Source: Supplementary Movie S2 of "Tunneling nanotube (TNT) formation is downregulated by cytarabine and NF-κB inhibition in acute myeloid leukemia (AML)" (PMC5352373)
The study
The authors look for TNTs, thin membrane tubes containing F-actin that connect cells above the substrate, in leukemia cells from patients and in cell lines, and examine how chemotherapy drugs relate to them.

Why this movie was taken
Leukemia cells in suspension move and their TNTs break easily during imaging, so the authors used the adherent human osteosarcoma line SAOS-2, known to form TNTs. Cells on a fibronectin-coated slide were given 100 nM daunorubicin for 2 h, stained with WGA-Alexa 488 and filmed live in saline. Only DIC (grey) and the red channel were recorded, to limit light exposure; the membrane stain is therefore not displayed. Red is the drug's own fluorescence. Single zoomed panel showing parts of two cells and a TNT that the authors say connects them; white arrowheads are the authors' marks for daunorubicin associated with the TNT. One image every 15 s, printed clock 0 to 120 s. Scale bar 10 µm.

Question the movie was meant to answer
Does the position of daunorubicin signal at the TNT change over time, and how does it compare with signal elsewhere?

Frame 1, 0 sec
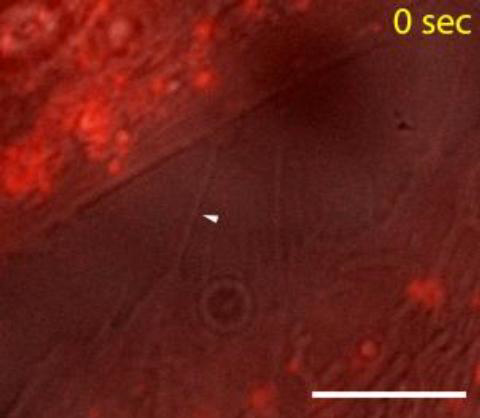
Two SAOS-2 osteosarcoma cells face each other across a narrow gap, bridged by a thread roughly 8-9 µm long that the authors identify as a TNT. In other cells, TNTs are F-actin-supported membrane tubes that can carry vesicles or organelles by motors or membrane flow. Daunorubicin is a membrane-permeant weak base: it diffuses into cells, binds DNA, where its fluorescence is largely quenched, and becomes protonated and trapped in acidic compartments. After 2 h of exposure, both cells hold drug in discrete bodies, probably lysosomes or late endosomes, though no organelle marker confirms this. The upper cell carries dense clusters of them set back from its straight margin, while the visible part of the lower cell has fewer, scattered ones.

The experiment asks whether drug at the tube changes position, as vesicle transport would predict, or stays put. At the start, the thread runs from the upper cell's edge to the lower cell's margin, with a fainter, roughly parallel thread nearby. Drug signal at the arrowhead is barely distinguishable from background, far weaker than in the cell bodies, so any cargo there is small or dilute. With the membrane stain undisplayed, this frame cannot establish whether the tube is open at both ends.

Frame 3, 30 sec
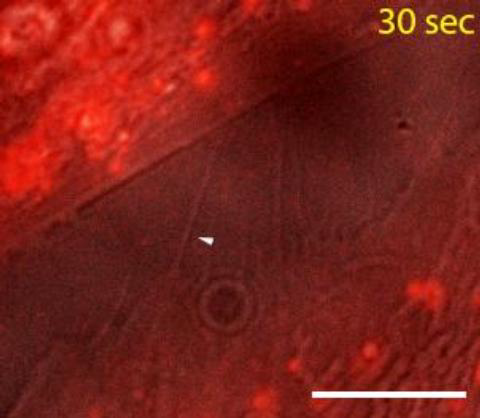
The drug position the authors mark holds still for the first 15 s, then moves about 1.5 µm along the intact tube toward the lower cell by 30 s. If it follows one daunorubicin-bearing body, that step means at least 0.1 µm/s after a pause, or 0.05 µm/s averaged over the interval. This is below typical kinesin or dynein runs but near the maximum of about 0.08 µm/s reported for mitochondria in microtubule-containing TNTs between healthy and UV-damaged PC12 cells (PMC4572865). Interrupted motor runs, slow actomyosin transport or membrane flow could all produce it, and the frames cannot separate them. The drug signal at the mark is so faint that the displacement rests largely on the authors' tracking.

The drug-filled bodies inside both cells hold nearly the same positions, including those just behind the upper cell's margin. The tube shifts sideways by less than 0.1 µm, so drift of the whole field does not explain the mark's movement. Daunorubicin looks brighter in the upper cell, but the gap also changes in brightness and grain, so this is not good evidence of new uptake.

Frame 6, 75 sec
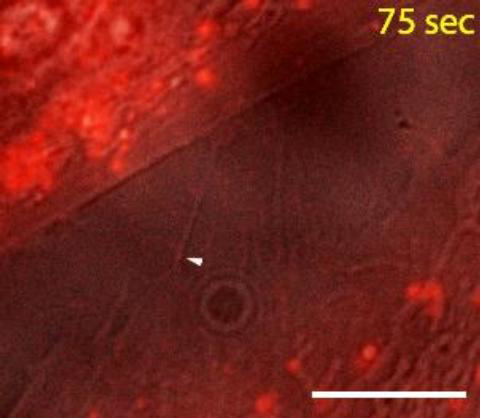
The drug-bearing body that the authors are following appears to continue along the tube in the same direction, in uneven steps of roughly 0.8, 0.2 and 0.7 µm per 15 s. Their mark ends about 1.5 µm closer to the lower cell, near the lower end of the visible thread. A small daunorubicin spot is just discernible on the tube beside its tip at 60 s and less surely at 75 s, only slightly above the grain of the gap and several times weaker than bodies inside the cells. Net speed over these 45 s is about 0.035 µm/s, below the previous step. Repeated steps one way favour directed movement over random jiggling, but so few faint positions cannot rule out diffusion or identify a motor.

The tube's upper stretch is clear at 60 s and has faded at 75 s, while the lower stretch keeps its line. A snapped, taut tube would probably recoil or slacken, so a focus change or vertical shift of this suspended thread is likelier. Most drug-filled bodies in both cells stay within a fraction of a micrometre of their earlier positions; one cluster in the lower cell changes shape slightly. Entry of the spot into the lower cell is not visible.

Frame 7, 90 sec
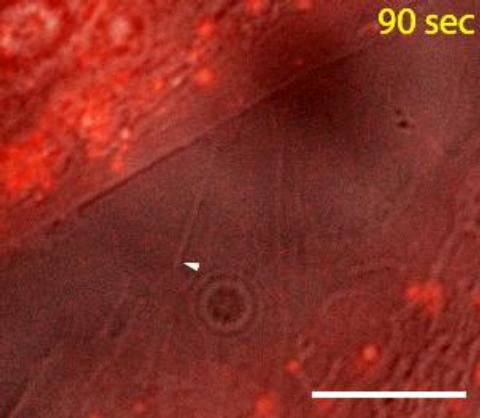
The drug-bearing body the authors are following creeps on near the lower end of the visible tube. Their mark advances about 0.4 µm in 15 s, roughly 0.03 µm/s, which is shorter than the previous step but close to the average over the movie so far and near the uncertainty in placing so faint a signal. A pause where the tube meets the cell therefore cannot be claimed. Daunorubicin beside the mark is no more distinct than before, so neither delivery into the lower cell nor loss of the drug is shown.

The tube itself is intact: its upper stretch is visible again toward the upper cell's margin, on the same line as before, supporting the earlier reading of a focus change rather than breakage. Fine parallel threads in the gap and texture in the lower cell also become clearer. Gap and cells all turn paler together, so the slightly duller drug clusters in the upper cell are not good evidence of efflux. Most drug-filled bodies there keep their arrangement, showing little net transport over these 15 s.

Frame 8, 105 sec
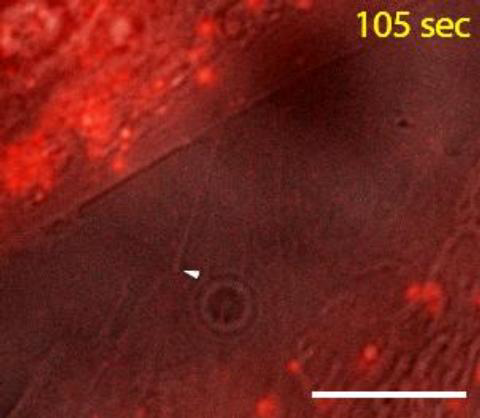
The drug-bearing body the authors are following keeps moving slowly toward the lower cell: their mark advances about 0.5 µm, or 0.035 µm/s, close to the average over the whole movie so far. Intermittent motor runs or slow actin-linked or membrane flow still fit equally well.

The tube keeps the same straight line, to within about 0.1 µm, so sideways flexing does not carry the mark along. The mark now lies beside the tube's visible lower end, where the thread meets the lower cell's faint margin. The thread is too smooth to show whether it slides lengthwise. The neighbouring threads fade again, which a focus change would explain.

Drug-filled bodies in both cells look crisper but keep their positions to within a few tenths of a micrometre, so the sharper lower-cell cluster is not evidence of new drug arriving. No daunorubicin is seen entering that cell from the tube.

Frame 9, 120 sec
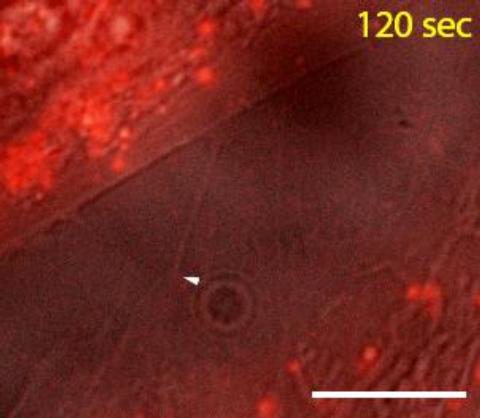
The drug-bearing body the authors are following seems to keep creeping toward the lower cell. Their mark advances another 0.4 µm or so, about 0.03 µm/s, with a faint daunorubicin smudge beside its tip. Across 120 s the marks add up to roughly 4.3 µm, never reversing. In contrast, most drug-filled bodies in both cells end within 0.1-0.4 µm of where they began, probably because they are crowded or tethered. One in the lower cell creeps about 0.7 µm away from the gap over the whole movie, still some six times slower than the mark. The upper cell's margin and the bodies behind it recede only 0.1-0.2 µm, away from the mark's direction, so cell movement does not explain its path.

The tube stays on the same straight line as at the start, although its upper stretch is faint. Its visible lower end hardly moves while the mark reaches or slightly passes it, which weakly favours cargo moving relative to the tube over the tube sliding.

The movie therefore supports slow, one-way displacement of a little drug signal along the tube, though it rests largely on the authors' tracking. It shows neither departure from the upper cell nor delivery into the lower one, and the drive (motors, actin or membrane flow) remains unknown.

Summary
Two SAOS-2 cells, loaded with daunorubicin for 2 h, keep the drug mainly in discrete bodies, probably acidic lysosomes or late endosomes that trap this weak base. A thread that the authors identify as a TNT spans the gap between them. In other cells, such tubes carry organelles by motors, actin-linked transport or membrane flow.

At 0 s the authors mark barely detectable drug signal part-way along the tube. Their mark stays there at 15 s, lies about 1.5 µm closer to the lower cell at 30 s, another 1.5 µm or so closer by 75 s, then advances 0.4-0.5 µm every 15 s to 120 s. The total is roughly 4.3 µm, averaging 0.035 µm/s, ending near the lower end of the visible thread. Meanwhile most drug-filled bodies in both cells keep their arrangement. Parts of the tube fade at times but reappear on the same straight line, so it probably stays intact. Neither departure of drug from the upper cell nor delivery into the lower one is visible.

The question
Partly. The marked daunorubicin position shifts one way, in uneven steps, along the tube toward the lower cell (compare 0, 30, 75 and 120 s), while most drug-filled bodies inside the cells end within 0.1-0.4 µm of their starting points; the clearest exception, in the lower cell, creeps about 0.7 µm. This contrast, and a tube that hardly shifts sideways, argue against drift of the whole field and favour local displacement along the tube. However, the drug at the tube is close to background in every frame, with only a faint smudge, best at 60 and 120 s, so its path depends largely on the authors' arrowheads. One tube followed for two minutes cannot show that a single body was tracked throughout, identify the drive, or demonstrate transfer between cells.

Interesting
First, the upper cell holds many more drug-filled bodies than the visible part of its neighbour. This could reflect differences in lysosome content, uptake or efflux; the pattern is clear, but only parts of the cells are shown. Whole-cell imaging with LysoTracker and an efflux inhibitor would test it.

Second, fine threads run roughly parallel to the marked tube across the gap, clearest at 30 and 90 s. They could be further TNTs or retraction fibres left as the cells separated. I am fairly sure they exist, but not what they are. Membrane and F-actin z-stacks would show whether they hang above the substrate.

Third, one drug-filled body in the lower cell creeps steadily away from the gap, about 0.7 µm in 120 s, while another near it moves less than 0.1 µm. Slow transport of that one body or local flow of cytoplasm could explain it; I favour neither. Longer imaging with a LAMP1 marker and nocodazole would show whether microtubules are needed.

